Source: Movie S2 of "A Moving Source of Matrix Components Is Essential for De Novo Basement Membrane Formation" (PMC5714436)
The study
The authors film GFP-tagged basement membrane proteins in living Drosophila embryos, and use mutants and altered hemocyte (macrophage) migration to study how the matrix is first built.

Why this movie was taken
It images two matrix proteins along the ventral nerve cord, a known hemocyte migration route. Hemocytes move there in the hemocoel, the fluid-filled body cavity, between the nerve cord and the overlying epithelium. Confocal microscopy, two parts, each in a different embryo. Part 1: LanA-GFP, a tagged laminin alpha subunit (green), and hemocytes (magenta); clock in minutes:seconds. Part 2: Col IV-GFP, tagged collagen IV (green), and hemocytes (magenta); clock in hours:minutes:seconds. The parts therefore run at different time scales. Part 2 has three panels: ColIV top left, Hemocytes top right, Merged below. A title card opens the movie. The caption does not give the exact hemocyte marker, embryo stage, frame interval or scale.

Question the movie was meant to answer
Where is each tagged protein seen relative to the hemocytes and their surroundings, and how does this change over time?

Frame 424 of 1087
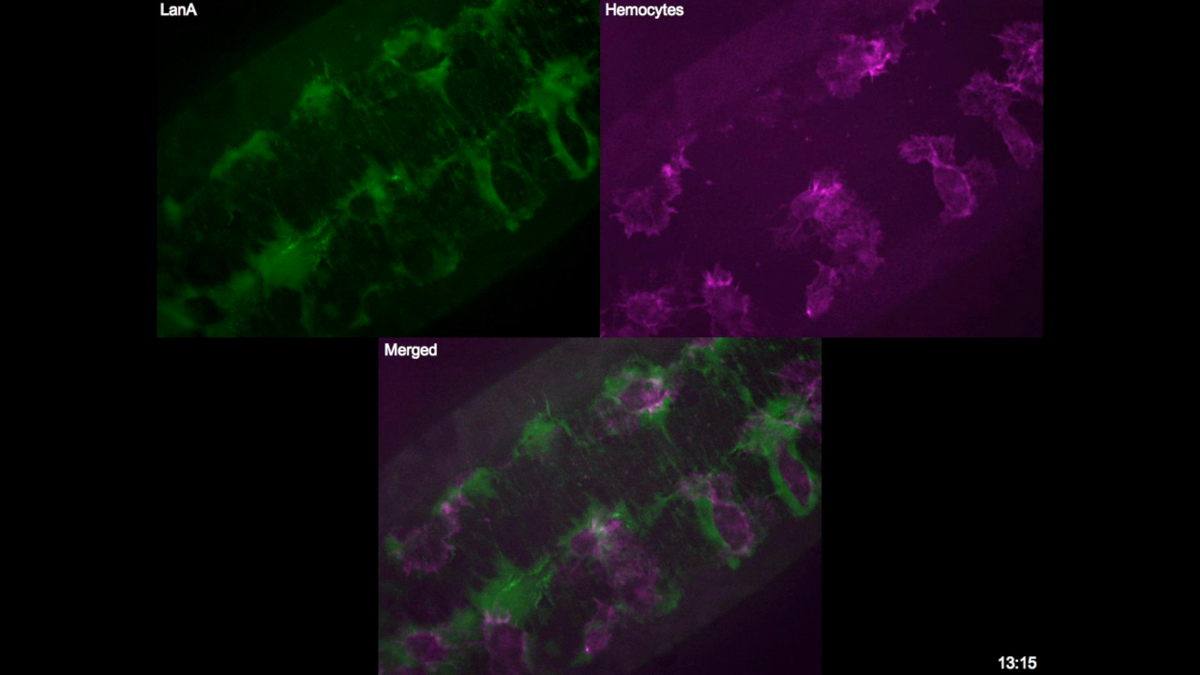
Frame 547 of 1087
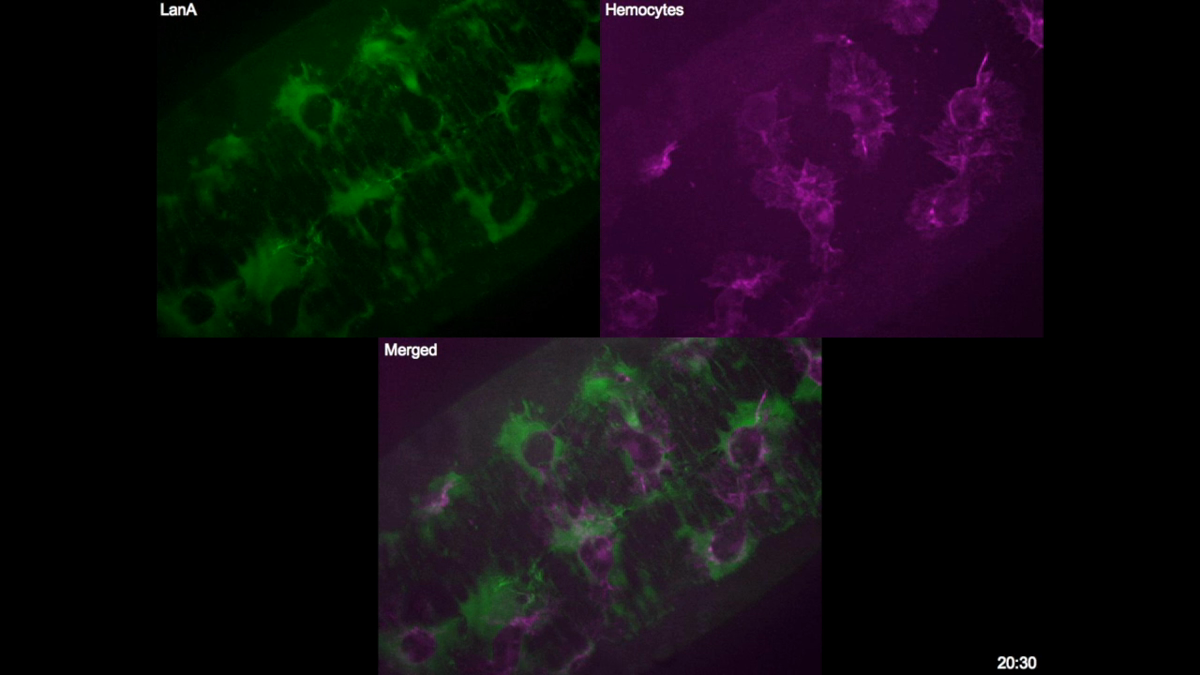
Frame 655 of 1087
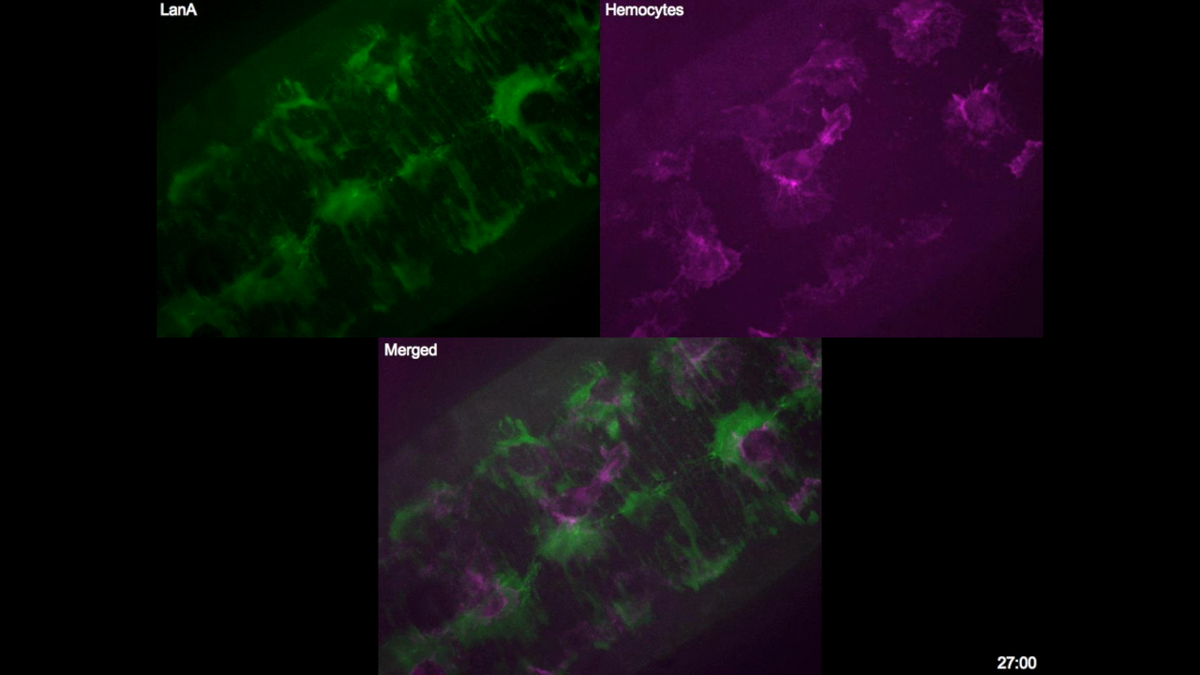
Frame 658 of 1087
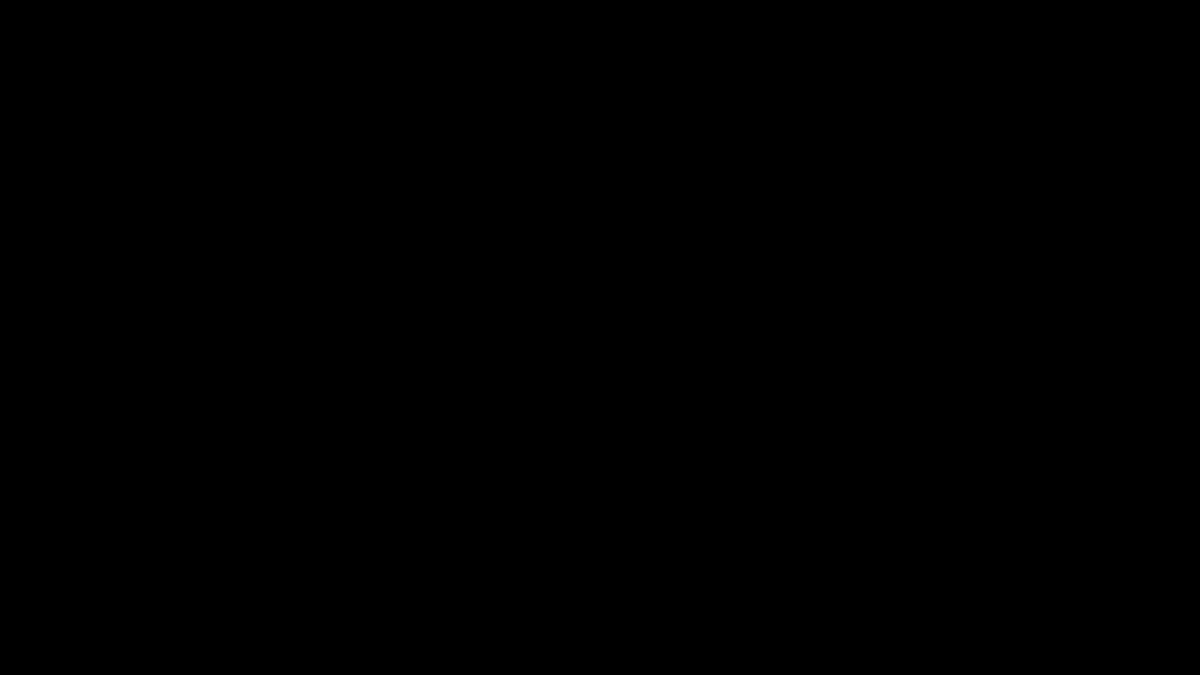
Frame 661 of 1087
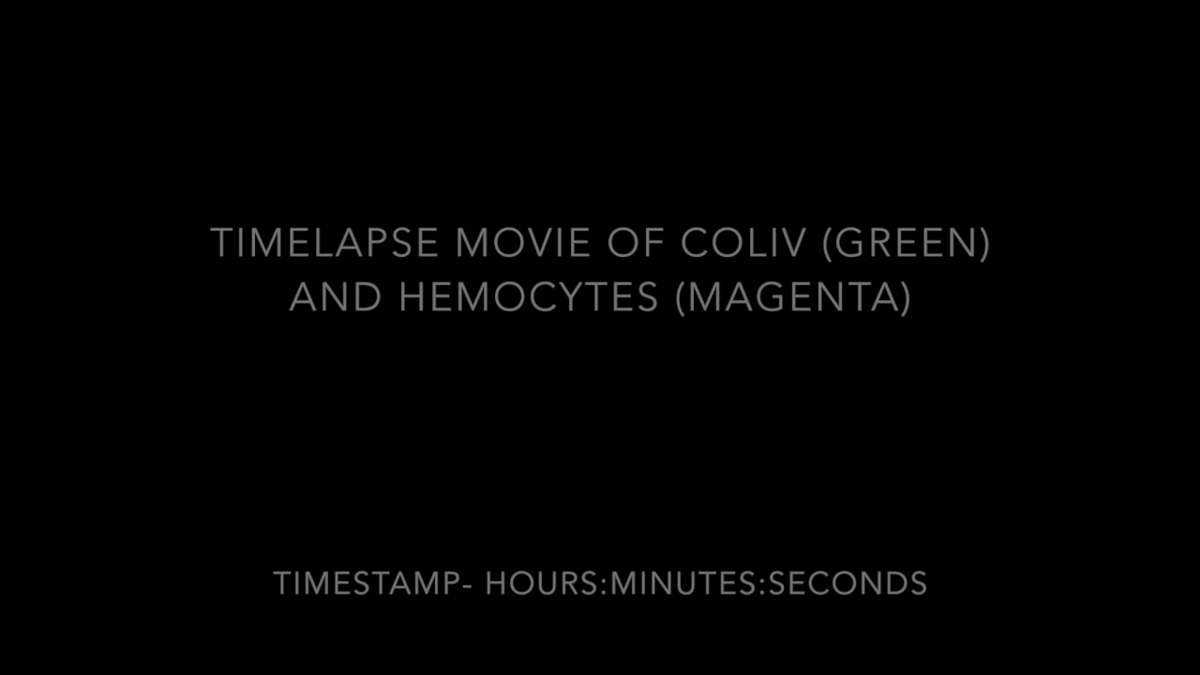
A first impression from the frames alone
Laminin organises into parallel transverse streaks while the cord shortens along its axis. Seen: short parallel LanA streaks are already present by 05:45. They lengthen and become denser across both flanks from about 12:00 to 20:30, run across the cord, and persist to 27:00. No single hemocyte leaves a matching trail, and total LanA rises little. The notes record the cord shortening by almost a tenth over the same period. Known: in other work hemocytes deposit laminin in streaks. Inference: three models fit. Axial compression could buckle or pleat an existing film into ridges perpendicular to the shortening. Crossing hemocytes could comb or add thin laminin. Laminin could also collect on an underlying transverse template such as cell borders, axon bundles or muscle edges. The mechanical model would make tissue shortening a patterning force for the matrix.

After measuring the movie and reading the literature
Laminin lines up across the fly nerve cord
In one filmed fly embryo, laminin on the surface of the nerve cord changed over 27 minutes from speckle into fine parallel streaks running across the cord; what orients the streaks was not tested.

The tests that would decide the cause could not be run: no depth stack, no marker for the cells beneath, and no LanA movie at this scale without hemocytes or without shortening. What follows is a confirmed pattern in one embryo with an untested mechanism.

Seen: laminin on both flanks changes from speckle to fine lines across the cord. Alignment rose in 5 of 6 fixed windows and in 62 of 68 overlapping windows that follow the tissue. Transverse ridges gained cover while axial ones did not, and median laminin did not rise. A transverse bias exists at the first frame. Streaks lengthen and align; spacing does not change. Kymographs show bands riding with the cord while hemocytes pass, but pattern correlation is near null by 6-10 min in most strips. One off-cord control window drifted to the same angle late in the movie, so a shared optical or tissue contribution is not excluded.

Untested: what orients the streaks. Pleating by shortening is the appealing idea, and the cord does shorten by about 8-12% in this field. Against its being necessary for transverse order, Col IV is already transverse at stage 14 in another embryo (12 of 12 frames, left flank), before shortening starts in stage 15. Within this embryo, 15 upper-flank windows show no relation between strain and alignment gain, but tracking is noisy, the lower flank was not tested and had shortened early, so compression may still contribute.

Hemocytes are a fair rival. They leave laminin streaks elsewhere (PMC5695906) and Col IV puncta here, and could have laid the stage 14 grain. Alignment gain did not correlate with visits in 68 windows, and one srpAS panel shows faint transverse laminin by eye. However, visited windows gained slightly more than unvisited ones, and late +Pvf2 flanks were less aligned than control. Soluble laminin in grooves also remains possible, given its fast recovery after bleaching.

I lean, at about 40%, to laminin filling in along a pre-existing transverse template; this is inference. It does not extend to Col IV in part 2, where 0 of 3 windows aligned.

The source paper prints the streaks (Fig 2A, stage 16), but the passages read do not describe them. Fig 1, the Figs S1, S2 and S4 pages and Movie S1 were not opened. What is left as new is a measured alignment in one embryo, close to known fibrillar matrix. Useful next steps are LanA with a glial-membrane marker in depth, and secreted GFP on the flanks.

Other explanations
1. Hemocytes deposit or comb the streaks, about 25%. For: PMC5695906 reports hemocyte laminin streaks; Col IV puncta laid under lamellae become longer fibrils, which could also explain the stage 14 grain; some kymograph bands start when a cell leaves; visited windows gained slightly more (0.21) than windows unvisited from 7-21 min (0.16, n=8); late +Pvf2 windows are less aligned. Against: no visit correlation; 6 nearly unvisited windows still gained 0.16; faint srpAS texture. Earlier passage is unfilmed.

2. Soluble laminin in transverse grooves, or focus change, about 20%. For: the paper shows soluble LanA filling the hemocoel and LanA FRAP recovering to about 65% in 2 min at the midline; pattern memory is short; off-cord window drifted to the same angle. Against: bands ride with tissue; median intensity steady or slightly falling.

3. Axial compression pleats a film (the finding's favoured model), about 15% as main cause. For: orientation fits; shortening is concurrent; lower-flank strain was already -5.8% in 0-12 min; +Pvf2 also impairs condensation. Against: upper flank aligned while strain was only about -1% (0-12 min); flat spacing; upper-flank gain similar in strained windows (0.02-0.39, mean 0.18, n=5) and near-zero-strain windows (0.00-0.38, mean 0.21, n=8). Strain tracks are noisy, some giving implausible local values, and the lower flank was not tested. Not excluded.

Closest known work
Nearest: PMC5714436 (source; opened, passages): same tissue; shows these streaks in Fig 2A, and reports Col IV fibrils and LanA sheets. Left as new: the measured transverse alignment of LanA and its strengthening over 27 min, in one embryo.
PMC5695906 (opened, passages): hemocytes deposit laminin in streak-like structures; no parallel array across the cord in passages read.
PMC10390342 (opened, passages): shortening starts in stage 15 and depends on Col IV and hemocytes; matrix tension drives shortening, the reverse of shortening patterning matrix. No laminin streaks or wrinkles in passages read.
PMC9905486: seen in search, not opened.

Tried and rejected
Peak spacing: flat, dominated by speckle. Long-lag pattern correlation: near null at 6-10 min, so no claim of long-lived individual streaks. Off-cord control window: not clean at the end. 2-D patch tracking too noisy, replaced by 1-D flank tracking, also noisy. Part 2 Col IV: 0 of 3 windows aligned. Movie S4 part 2: too coarse and stitched to settle hemocyte dependence; last time point went against hemocyte independence. First Part 2 script failed on a missing frame and was rerun. My earlier statement that near-zero-strain windows all gained 0.26-0.39 was too selective; the full range is 0.00-0.38.

